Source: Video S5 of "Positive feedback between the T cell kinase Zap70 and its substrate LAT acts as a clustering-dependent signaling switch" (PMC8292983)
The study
The authors use blue light to bring the T cell kinase Zap70 together with its membrane-localized substrate LAT, either as one-to-one pairs or as larger clusters, and monitor signaling in cells that are not T cells.

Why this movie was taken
It tests serum-starved NIH 3T3 mouse fibroblasts carrying the pairs-only system (iLID-Only), with the Zap70 mutant K362E, which has weak constitutive activity. Confocal images show the same field in three grayscale panels. Left: TagRFP-tagged Zap70, showing its location. Middle: ErkKTR-irFP, a reporter that leaves the nucleus when Erk is active. Right: GCaMP6f, brighter when calcium rises. A blue bar under the clock marks blue light. Frames are 15 s apart for 15 min; the clock reads hours:minutes. The scale bar length is not stated for the movie (20 µm in related figures).

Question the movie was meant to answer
What happens, if anything, to Zap70 location, Erk activity and calcium in these cells under blue light, and when?

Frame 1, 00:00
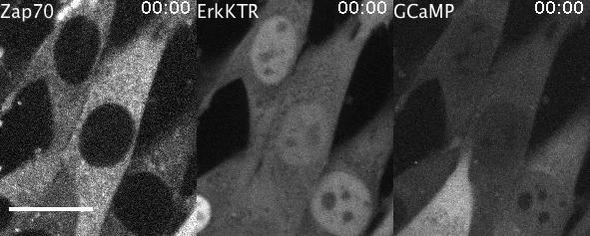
These fibroblasts carry a transplanted piece of T cell receptor signaling. In T cells, Zap70 phosphorylates tyrosines on the membrane adaptor LAT. Phosphorylated LAT docks Grb2-SOS, which drives Ras and Erk, and PLCγ, whose product IP3 releases calcium from the ER. Fibroblasts have most of this downstream machinery but normally lack Zap70 and LAT. Here blue light should make iLID bind its partner and bring one Zap70 to one LAT at the membrane. The experiment asks whether pairing alone, with the weakly active K362E kinase, is enough to signal.

No blue bar is showing yet, and the cells look largely unstimulated. Zap70 fills the cytoplasm diffusely and is excluded from the nuclei, with no general enrichment along cell edges, so most of it is probably unbound. ErkKTR is concentrated in the upper and lower-right nuclei, sparing the nucleoli, which reports low Erk activity as expected after serum starvation. The central nucleus exceeds its cytoplasm only slightly, perhaps from some basal Erk activity. GCaMP is dim in the central and upper cells, consistent with resting calcium. The much brighter cell at lower left could have higher calcium or simply more sensor, which one frame cannot separate.

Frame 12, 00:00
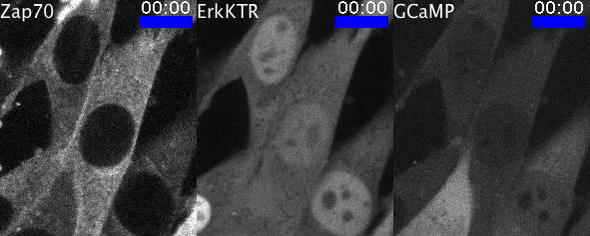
Blue light has switched on the pairing step: Zap70 is moving from the cytosol to the plasma membrane within a single 15 s interval. In the central fibroblast the cytoplasm dims and thin, continuous lines of Zap70 appear along both flanks, including the border with its neighbours, where the protein had been diffuse. This speed fits known iLID chemistry: blue light uncages a peptide on the LOV domain within seconds, and freely diffusing Zap70 carrying the binding partner is then captured at LAT. The lines are smooth, without obvious clusters, as expected for one-to-one pairs. Considerable Zap70 remains in the cytoplasm, perhaps because recruitment is incomplete or LAT sites are limiting.

Downstream signaling shows no response yet. ErkKTR keeps its nuclear-to-cytoplasmic pattern and GCaMP does not rise in any cell. That is not evidence of failure, because LAT phosphorylation, the Ras-Erk cascade and KTR export together usually take minutes, and PLCγ-driven calcium release can also lag.

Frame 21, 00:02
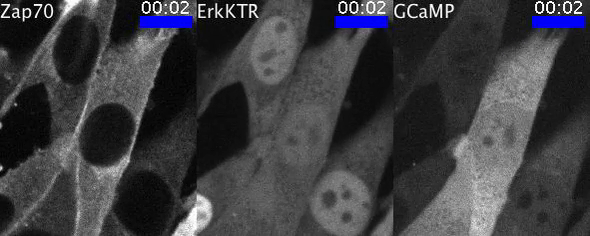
The central fibroblast gives the first downstream response, a calcium rise, while its Erk reporter has barely moved. Zap70 keeps thinning in its cytoplasm, and its enrichment along the plasma membrane builds over roughly the first minute of light before levelling off. GCaMP then lifts slightly toward the cell's lower end for one sample and, at about 2.5 minutes, jumps roughly fourfold through cytoplasm and nucleus within 15 s.

This delayed, explosive onset suggests that IP3 built up, presumably through PLCγ, until ER release through IP3 receptors became regenerative. The early lift at the lower end could be where release started. A spontaneous spike remains possible from one event.

The central nucleus still holds slightly more ErkKTR than its cytoplasm; the ratio slips only from about 1.17 to 1.1. Erk may be starting to respond, but kinase translocation reporters integrate activity and respond over minutes (PMC11871455), so this reporter cannot yet say which branch began first.

The response is not shared. The upper cell also recruits Zap70, yet its KTR stays nuclear and its calcium low; the lower-right cell, with dimmer Zap70, is likewise unresponsive. Differences in component levels may set each cell's threshold. The lower-left cell's steady GCaMP brightness favors abundant sensor over a calcium transient.

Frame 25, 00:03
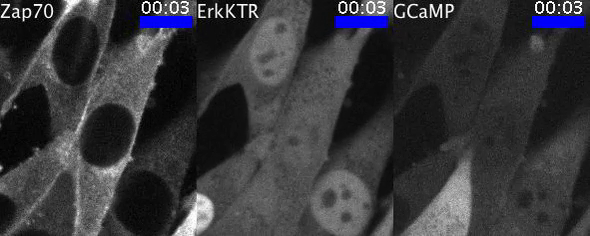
The central fibroblast's Erk reporter starts to leave the nucleus as its calcium pulse ends. GCaMP falls roughly halfway within 15 s, holds near that level with a slight rebound for about 30 s, then drops to near resting. SERCA and plasma membrane pumps probably clear the calcium, while the plateau could reflect further release or store-operated entry; 15 s sampling could also hide repeated spikes. Blue light stays on and Zap70 stays at the membrane, so lost recruitment does not explain the drop.

ErkKTR's nuclear excess shrinks over the last 30 s until the nucleus is almost indistinguishable from the cytoplasm. Visible export therefore begins 45-60 s after the calcium jump. Erk is probably being activated through LAT, Grb2-SOS and Ras, though calcium could also help. The upper and lower-right nuclei still retain most of their reporter. The GCaMP-bright cell at lower left brightens by about a quarter during these samples, perhaps a modest calcium rise of its own.

The central cell's outer flank also becomes studded with small protrusions, and a rounded, Zap70-edged bulge at its upper end turns GCaMP-bright just as the cell body dims. ErkKTR shows no matching bright spot, so locally high calcium is more likely than thicker cytoplasm. Ras or PI3K signaling to actin could cause the shape changes.

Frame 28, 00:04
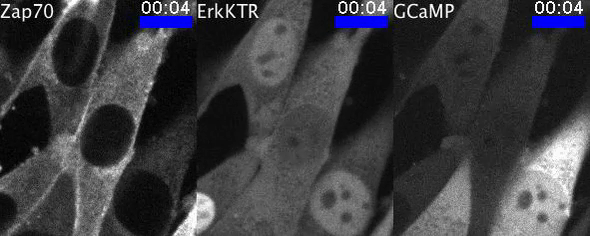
The lower-right fibroblast, unresponsive until now, fires its own calcium response. Its GCaMP creeps up slightly for two samples, then jumps within one 15 s interval through cytoplasm and nucleus, sparing nucleoli. This again suggests regenerative ER release, with calcium probably entering the nucleus through its pores. Its ErkKTR remains strongly nuclear, so calcium precedes any visible Erk response, as it did in the central cell. Its dim Zap70 shows no clear membrane line, so a spontaneous spike or a signal from a neighbour, such as ATP, remains possible.

The upper cell also begins to respond in calcium. From about 3:45 its GCaMP brightens beyond the nucleus toward its upper end, with little change in its lower cytoplasm, and then partly falls back. This weak, local rise may be IP3 receptors opening without igniting the whole cell. Its ErkKTR is still nuclear.

In the central cell, Erk activity keeps rising although calcium is back at rest: ErkKTR now falls below cytoplasmic level in the nucleus, so export has overtaken import. The GCaMP-bright spot at its upper end fades within about 30 s, while the rounded Zap70 outline persists. The structure outlasting the signal supports a brief calcium rise confined there.

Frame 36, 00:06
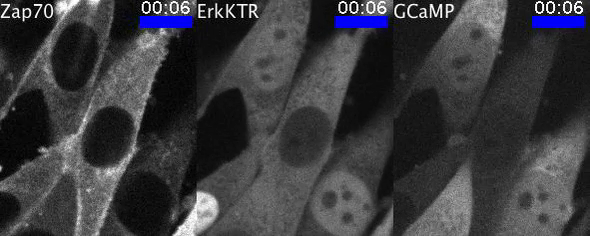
The upper fibroblast's calcium response grows and its Erk response begins, in that order. GCaMP climbs from about 4:30, always strongest toward its upper end, peaks at 5:00 with a smaller nuclear rise, stays partly elevated for most of a minute, returns near rest, then rises strongly again through cytoplasm and nucleus at 6:15. ErkKTR starts to leave its nucleus only at about 5:45, roughly two minutes after calcium first rose there, and the nucleus still holds a modest excess.

The lower-right fibroblast repeats its calcium release: GCaMP sags, surges through the whole cell within 15 s, drops to a plateau with a small rebound, then falls well below it. Such cycles fit IP3 receptors opening, inactivating and recovering while pumps refill the ER, and make a lone spontaneous spike less likely. Its ErkKTR stays nuclear, so repeated calcium release has not sufficed for clear Erk activation here.

The fibroblast at the lower-left edge, otherwise dim in GCaMP, brightens faintly through its cytoplasm at 5:00-5:15, probably a small calcium rise; its nucleus keeps its ErkKTR.

The central cell's nucleus loses still more ErkKTR while calcium stays at rest.

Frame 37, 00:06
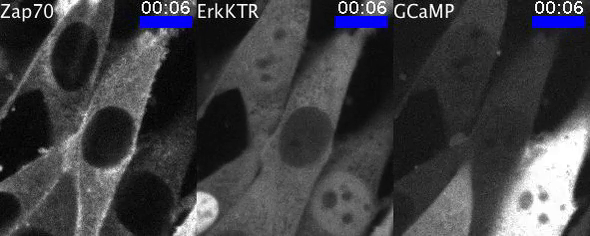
The lower-right fibroblast fires a third calcium release, while the upper cell's pulse ends. In the lower-right cell, GCaMP climbs from its partly lowered level to saturating within one 15 s interval, through cytoplasm and nucleus but not nucleoli. Because the signal saturates, its true peak is hidden. A third surge strengthens the case for repeated IP3-receptor release from a refilled ER, though it does not prove that Zap70 drives it. The adjoining central cell stays at rest, so calcium or ATP is not visibly spreading to it now.

In the upper cell, GCaMP drops to near resting, probably through SERCA and membrane pumps, while its ErkKTR stays nearly even between nucleus and cytoplasm. As in the central cell, Erk activity outlasts the calcium pulse. The central nucleus remains depleted of reporter.

The lower-right nucleus may be slightly dimmer in ErkKTR, perhaps the start of export, but it still exceeds its cytoplasm. Zap70 recruitment is essentially unchanged, so these differences arise downstream of pairing.

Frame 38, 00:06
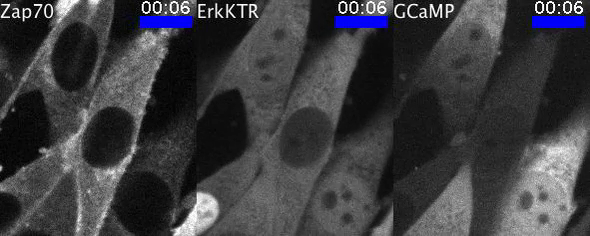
The two calcium-active fibroblasts move in opposite directions, so each is running its own release cycle. The lower-right cell falls from saturation to a plateau within 15 s, as after its previous surge. GCaMP stays brightest in the patchy cytoplasm beyond the nucleus. Nuclear calcium usually clears more slowly, so this could mean release continues near the ER, though uneven sensor or cell thickness could also explain it.

The upper fibroblast, near rest a moment ago, releases calcium again. GCaMP is strongest toward its upper end, weaker in the nucleus and barely raised in the lower cytoplasm. Its rises at about 00:05 and 30 s ago had the same bias, so this end may be where IP3 first triggers release, or where ER and sensor are densest; one frame cannot show a wave. Its ErkKTR nucleus now roughly matches the cytoplasm.

The lower-right ErkKTR nucleus now exceeds its cytoplasm less clearly, strengthening the hint that Erk activation has begun there, after calcium. The central cell keeps resting calcium and a reporter-depleted nucleus.

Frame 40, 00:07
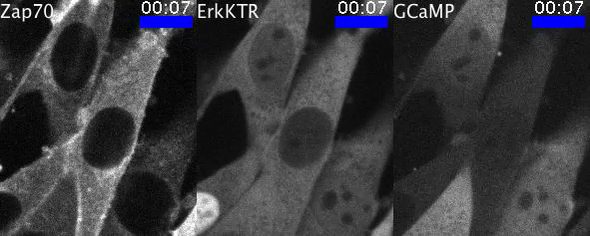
Erk is now active in the three fibroblasts whose whole nuclei are in view. In the upper cell, ErkKTR export overtakes import, leaving its nucleus darker than the cytoplasm. The lower-right nucleus loses its remaining excess over about 30 s and ends just below its cytoplasm, confirming that its earlier lag was a delay rather than a missing branch. Calcium came first in each of these cells, but the order alone does not show that it drives Erk. The partly visible nucleus at the lower-left edge is still rich in ErkKTR, though it dims slightly, perhaps the start of export.

Calcium keeps cycling in two cells. The lower-right cell's plateau rebounds nearly to saturation in the cytoplasm beyond the nucleus, with a smaller nuclear rise, then falls sharply everywhere within 15 s. This supports renewed release near the ER, with pumps then clearing it. The upper cell drops, then rises again through cytoplasm and nucleus, again strongest toward its upper end. Its alternation approaches the sampling limit, so the true rhythm may be faster. The central cell holds Erk activity at resting calcium, and Zap70 recruitment is unchanged.

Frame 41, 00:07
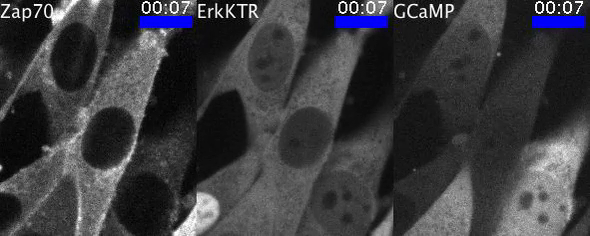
The lower-right fibroblast releases calcium again while its Erk response deepens, so both branches now run together in this cell. GCaMP surges from a lowered level within the same clock minute, brightest in the patchy cytoplasm just beyond the nucleus and weaker, though clearly raised, inside it. The same region led the previous rebound, which suggests a favored release site, probably dense ER with IP3 receptors. Cell thickness or uneven sensor could still contribute. The quick recurrence implies that IP3 stays high enough for receptors to reopen as they recover.

Its nucleus grows darker than the cytoplasm in ErkKTR, so export now clearly exceeds import, as it did earlier in the other two cells.

The upper cell's calcium falls only partway from its last rise and is still above rest, while its nucleus loses more reporter. The central cell keeps Erk active without a calcium rise, even beside its surging neighbour. Zap70 remains at the membrane, so these calcium swings do not follow visible changes in recruitment.

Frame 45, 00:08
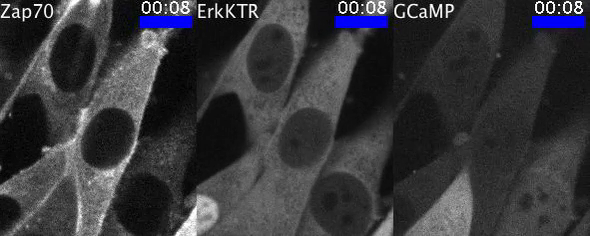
The lower-right fibroblast ends another calcium cycle while its Erk activity climbs smoothly through it. GCaMP declines over about 30 s, rebounds through cytoplasm and nucleus, then falls within 15 s close to its resting level. The central cell's first pulse had a similar plateau and late rebound, so renewed IP3-receptor release followed by pump clearance probably explains both. This rebound is nearly even across the cell, apart from a brighter arc along the nuclear edge, which weakens my earlier suggestion of a favored release site beyond the nucleus. The arc could mark release near the nuclear envelope or simply local sensor or geometry.

ErkKTR keeps leaving this nucleus, now clearly darker than its cytoplasm, without following the calcium swings. The Ras-Erk branch and the reporter's slow shuttling probably smooth out brief inputs.

A fourth fibroblast, at the lower-left edge, joins the Erk response: its partly visible nucleus steadily loses ErkKTR, though it still holds about twice its cytoplasm's level. Its GCaMP stays low meanwhile.

The upper cell's calcium settles near rest apart from a small lift, while its nucleus becomes more depleted of reporter. The central cell remains Erk-active at resting calcium, with Zap70 still at the membrane.

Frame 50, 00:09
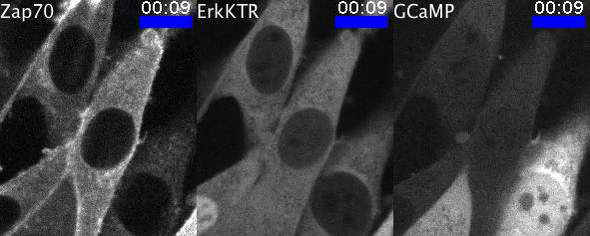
The lower-right fibroblast completes one calcium cycle and starts a larger one, so it remains in a self-renewing release rhythm. GCaMP jumps within 15 s, drains to near rest over about 30 s, lifts slightly, then surges through cytoplasm and nucleus to similar levels, nearing saturation only along the nuclear edge. The two surges are about a minute apart. The small rise before the second may be a few IP3 receptors opening and sensitizing the rest through released calcium. An arc along the nuclear edge stands out during that rise and again at the surge, consistent with release near there. However, ErkKTR shows a rim in the same place, so accumulated cytoplasm probably contributes.

This nucleus keeps losing ErkKTR until its nucleoli barely stand out, and export does not reverse when calcium falls. The cell at the lower-left edge also keeps exporting ErkKTR at low calcium, with its nucleus now less than half again above its cytoplasm. The upper and central cells hold Erk activity at resting calcium. Their membrane Zap70 is unchanged, so sustained pairing accompanies lasting Erk activity without continuous calcium release.

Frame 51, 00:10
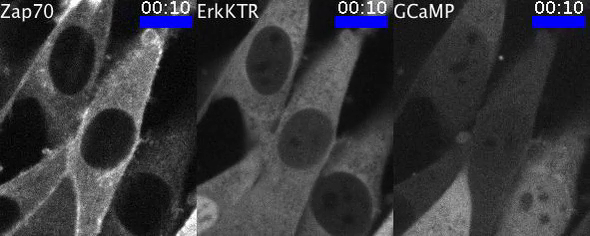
The lower-right fibroblast is clearing the calcium from its latest surge. GCaMP drops from near saturation to an intermediate level within one clock step, and the cytoplasm and nucleus end up nearly equal. IP3 receptors have probably closed or inactivated while SERCA and plasma membrane pumps remove calcium, and diffusion through nuclear pores evens out what remains. GCaMP is still above rest, as on earlier plateaus, so another rebound is possible.

The bright arc along the nuclear edge breaks into fainter patches, but the cytoplasm there stays about a third brighter than the rest of the cytoplasm, much as at the peak. Denser ER-rich cytoplasm or more sensor would scale this way, so the arc need not mark a release site.

ErkKTR remains depleted from the upper, central and lower-right nuclei, with no reversal as calcium falls, and the lower-left edge nucleus continues to lose its remaining excess. The upper and central cells show no clear calcium pulse, and membrane Zap70 is unchanged, so the drop does not reflect lost pairing.

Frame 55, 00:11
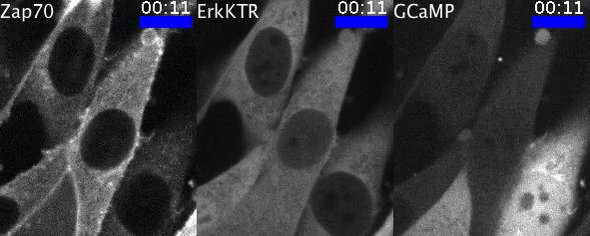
The fibroblast at the lower-left edge completes a slow Erk response. Its partly visible nucleus has been losing ErkKTR for about four minutes and now just matches the cytoplasm, later and more gradually than in the other three cells. GCaMP stays dim in this cell now, as it has throughout its export; only a faint rise at about 00:05 came before. Zap70 has lined its membrane since early in the light period. The delay again points to cell-specific thresholds downstream of recruitment.

The lower-right fibroblast does not rebound from its plateau. Calcium falls near rest within 15 s, creeps up slightly, then surges, probably as IP3 receptors recover and reopen. The bright arc beside the nucleus brightens with the whole cell, so it adds little evidence for release there.

The upper cell fires a brief pulse at 10:30, strongest toward its upper end and gone within 15 s, so its calcium cycling continues. Erk remains active in the other three cells.

The central cell's tip holds a rounded, Zap70-lined bleb whose GCaMP jumps within 15 s without a matching ErkKTR rise. This favors a real, confined calcium rise like the earlier one at this tip. In other cells, expanding blebs raise calcium locally through STIM-Orai1 entry (PMC7817837).

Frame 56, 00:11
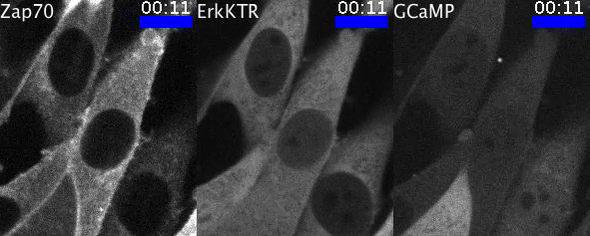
The lower-right fibroblast shuts off its latest calcium release and clears most of it within one 15 s interval. GCaMP drops from a high level almost to rest in cytoplasm and nucleus together, without the intermediate plateau that followed several earlier surges. IP3 receptors have probably closed more completely this time, letting SERCA and plasma membrane pumps work unopposed, although a brief plateau could fall between samples. The cytoplasm beside the nucleus dims with the rest and stays only slightly brighter, so it shows no separate site of lingering release.

The bleb at the central cell's tip loses its GCaMP signal too, nearly matching the cytoplasm, while its Zap70-lined outline persists. Because the structure outlasts the signal, this strengthens the case for a brief, confined calcium rise there rather than trapped sensor.

ErkKTR stays depleted from the upper, central and lower-right nuclei, while the lower-left edge nucleus slips a little below its cytoplasm. Membrane Zap70 does not visibly change, so Erk activity again rides through the fall in calcium.

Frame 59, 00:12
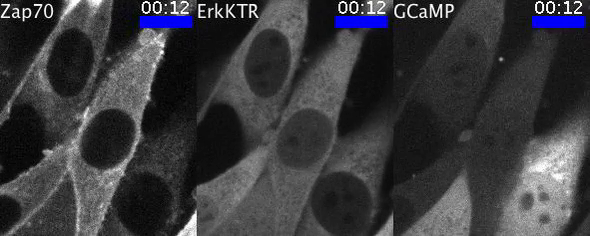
The lower-right fibroblast fires its calcium release again, about a minute after its last surge, so the release machinery keeps recovering while the light stays on. GCaMP first lifts faintly in the cytoplasm beside the nucleus, stalls for one interval, then leaps through the whole cell within 15 s. The small early rise probably reflects a few IP3 receptors opening without igniting the rest; as receptors recover and the ER refills, released calcium can trigger neighbouring receptors. Bright patches sit along the nuclear edge at the surge, but ErkKTR is patchy in the same places, so thicker or denser cytoplasm probably explains much of the pattern.

The upper cell releases calcium too, at 11:45, just before the lower-right surge. Its GCaMP builds over two samples to roughly double toward its upper end, rises in the nucleus as well, then drops within 15 s, leaving a faint remainder. The central cell between them stays near rest, so the close timing does not look like a spreading wave.

ErkKTR stays depleted from the upper, central and lower-right nuclei and falls further in the lower-left edge cell, while membrane Zap70 is unchanged. Renewed calcium release therefore adds no visible step to Erk activity.

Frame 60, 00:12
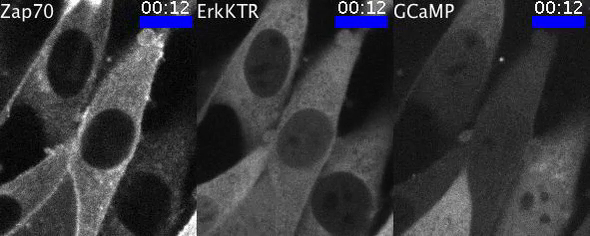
The lower-right fibroblast is shutting off its latest calcium release but has not finished clearing it. Within one 15 s interval GCaMP falls from its peak to an intermediate level, in cytoplasm and nucleus together. IP3 receptors have probably closed or inactivated, so SERCA and plasma membrane pumps now outpace release. The level is still above rest, as on several earlier plateaus and unlike the near-complete fall after the previous surge, so some receptors may still be open, or clearance may simply be caught midway.

The bright patches beside the nucleus dim with the rest of the cell but keep their positions and stand out by a roughly similar proportion. Uneven sensor or cell thickness would scale this way, although continuing release remains possible.

ErkKTR stays depleted from the upper, central and lower-right nuclei, and Zap70 still lines the membrane of the upper and central cells, so neither Erk activity nor pairing visibly follows this fall.

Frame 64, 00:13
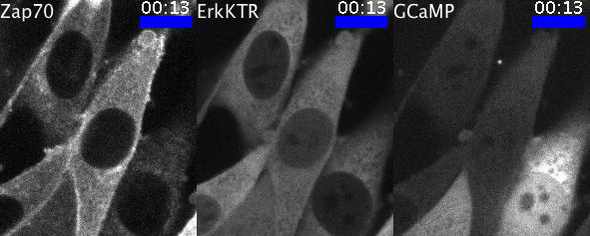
The lower-right fibroblast finishes one calcium cycle and fires the next, about 75 s after its last surge. GCaMP holds its intermediate plateau for one interval, falls to near rest within the next 15 s, pauses there for another sample, then leaps through cytoplasm and nucleus within 15 s. The plateau suggests that some release was still opposing the pumps. The near-resting pause then probably gave IP3 receptors time to recover and the ER time to refill.

This surge shows no faint rise beforehand, unlike the last, so such a lead-in is either not required or can fit between samples. The cytoplasm beside the nucleus again comes closest to saturation, but its patches were already visible during the decline and faded with the cell. Release from dense ER and local sensor or thickness therefore remain hard to separate.

The upper cell stays at resting calcium, and the central cell shows at most a faint lift for one sample at 12:45, before the surge, so the surge does not visibly spread. ErkKTR remains depleted from the upper, central and lower-right nuclei and membrane Zap70 is unchanged: steady recruitment still accompanies pulsing calcium but sustained Erk activity.

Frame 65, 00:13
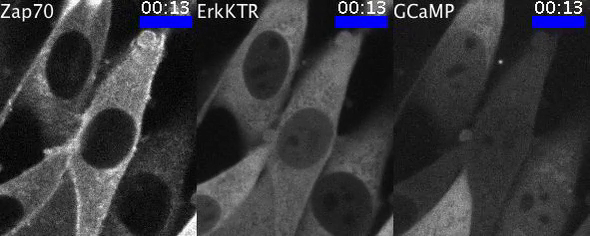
The upper fibroblast releases calcium again about a minute and three quarters after its last pulse, just as the lower-right cell shuts its own release off. In the upper cell, GCaMP rises within one 15 s interval through cytoplasm and nucleus, leaving the nucleoli dark, and is strongest toward its upper end. Its pulses at 10:30 and 11:45 had the same bias and similar size, so this cell cycles too, at irregular intervals. IP3 may reach threshold first at this end, although local sensor, ER density or thickness could contribute.

In the lower-right cell, GCaMP falls from its peak almost to rest with no sampled plateau, like its fast clearance at 00:11. IP3 receptors have probably closed together, leaving SERCA and membrane pumps unopposed.

The central cell between them stays at resting calcium, which argues against a spreading wave. ErkKTR and membrane Zap70 do not visibly change, so Erk activity follows neither the rise nor the fall.

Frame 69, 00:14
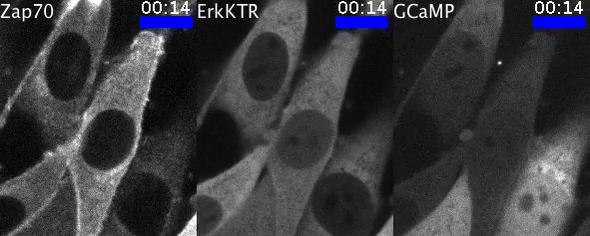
The lower-right fibroblast rests for most of a minute and then releases calcium again, about 75 s after its previous surge, so its rhythm persists late into the light period. GCaMP stays low with no clear lead-in, then leaps through cytoplasm and nucleus within 15 s, as expected if IP3 receptors recover and the ER refills until release becomes regenerative. This surge is lower than the last. The brightest patches again lie beside the nucleus, but that region is also faintly brighter at rest and in ErkKTR, so sensor abundance or thickness probably adds to any local release.

The upper cell's calcium instead fades over about 45 s, more gradually than the lower-right cell's last fall, perhaps because residual release opposes its pumps, and then lifts slightly again toward its upper end. The central cell stays at rest. The rounded bleb at its tip opens into a broader, still Zap70-lined dome, probably merging back into the cell end.

ErkKTR stays depleted from the upper, central and lower-right nuclei. The lower-right cell's dim Zap70 still shows no clear membrane line, so pairing there can only be inferred.

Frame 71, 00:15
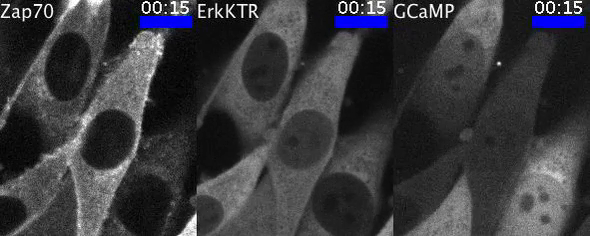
The upper fibroblast releases calcium again between one and two minutes after its last pulse, so two cells now cycle late in the light period. Its GCaMP first sinks to rest, then climbs within 15 s through cytoplasm and nucleus, again strongest toward the upper end, consistent with IP3 receptors having recovered.

The lower-right cell holds an elevated plateau for 30 s, dimming only slightly, probably because continued release nearly balances SERCA and membrane pumps. Its bright patches give way to an arc along the nuclear edge, but ErkKTR brightens in the same place, so denser or thicker cytoplasm probably contributes to the arc.

The central cell stays at resting calcium. ErkKTR remains depleted from all three nuclei, and Zap70 still lines the upper and central membranes. Over these 15 minutes, pairing the weak kinase with LAT was followed by lasting Erk activity but intermittent, cell-specific calcium release. Without a dark or LAT-free control here, causation remains an inference.

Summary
Blue light lets iLID bind its partner, pairing cytosolic Zap70 K362E with membrane LAT. Phosphorylated LAT should then recruit Grb2-SOS to activate Ras-Erk, and PLCγ to make IP3 and release ER calcium; none of these intermediates is imaged.

At 00:00, before light, Zap70 was diffuse and ErkKTR mostly nuclear. Within 15 s of light, Zap70 began to line cell membranes; enrichment built over about a minute and then stayed. The central cell fired one calcium pulse from about 2:15-2:30, lasting about a minute, and began exporting ErkKTR at about 3:15. The upper cell's calcium rose from 3:45 and its ErkKTR left from about 5:45. The lower-right cell pulsed from 4:15 and its ErkKTR left from about 6:00. A lower-left edge cell, with only a faint calcium rise at 5:00-5:15, lost nuclear ErkKTR slowly from about 7:00, reaching its cytoplasm's level at 11:00.

ErkKTR stayed out of all four nuclei to the end. Calcium cycled repeatedly in the lower-right cell and irregularly in the upper cell, and did not return across the whole central cell.

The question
Zap70 moves to the membrane within 15 s of light and remains there. Erk activates in all four cells whose nuclei can be followed, with export starting between about 3 and 7 minutes, and persists. Calcium rises clearly in three, starting between 2:15 and 4:15, as pulses rather than a sustained elevation.

The timing is answered clearly: compare 00:00 with 2:30 (central calcium high, ErkKTR barely changed), 4:15 (central nucleus depleted, lower-right calcium high) and 00:15. Cause is answered only partly. This movie has no dark or LAT-free control, no light-off period, few cells, and no clear membrane recruitment in the lower-right cell, the strongest calcium responder. A companion movie that file order suggests is wild-type Zap70 in the pairs-only system shows the same recruitment but no ErkKTR export or calcium rise in 15 minutes of light, which argues against the light alone and points to the mutant kinase.

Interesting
1. Calcium oscillates, often about every 60-75 s in the lower-right cell, while Erk stays steady. Regenerative IP3-receptor release could explain this. I am confident of the pulses, less so of their period at 15 s sampling. Test with faster imaging, PLC or IP3-receptor inhibitors, and light-off.

2. Cells differ in delay but share an order: calcium rises about one to two minutes before visible ErkKTR export in the three strong responders. This may be only the reporter's slower response (translocation reporters integrate kinase activity over minutes, PMC11871455), or calcium may help Erk. The edge cell reached strong Erk activity after only a faint calcium rise, which argues against a need for large pulses. The order is clear, the reason speculative. Test with calcium chelation, a faster Erk sensor, and measured LAT, PLCγ and SOS levels.

3. The central cell's tip forms a rounded, Zap70-lined bleb with brief, confined GCaMP rises at 3:30 and 11:00 and no matching ErkKTR brightening. Local entry is plausible, since STIM-Orai1 raises calcium in expanding blebs of other cells (PMC7817837). A link to Zap70 is a guess from one cell. Test with an actin marker, Orai1 and PI3K inhibition, and calcium-free medium.

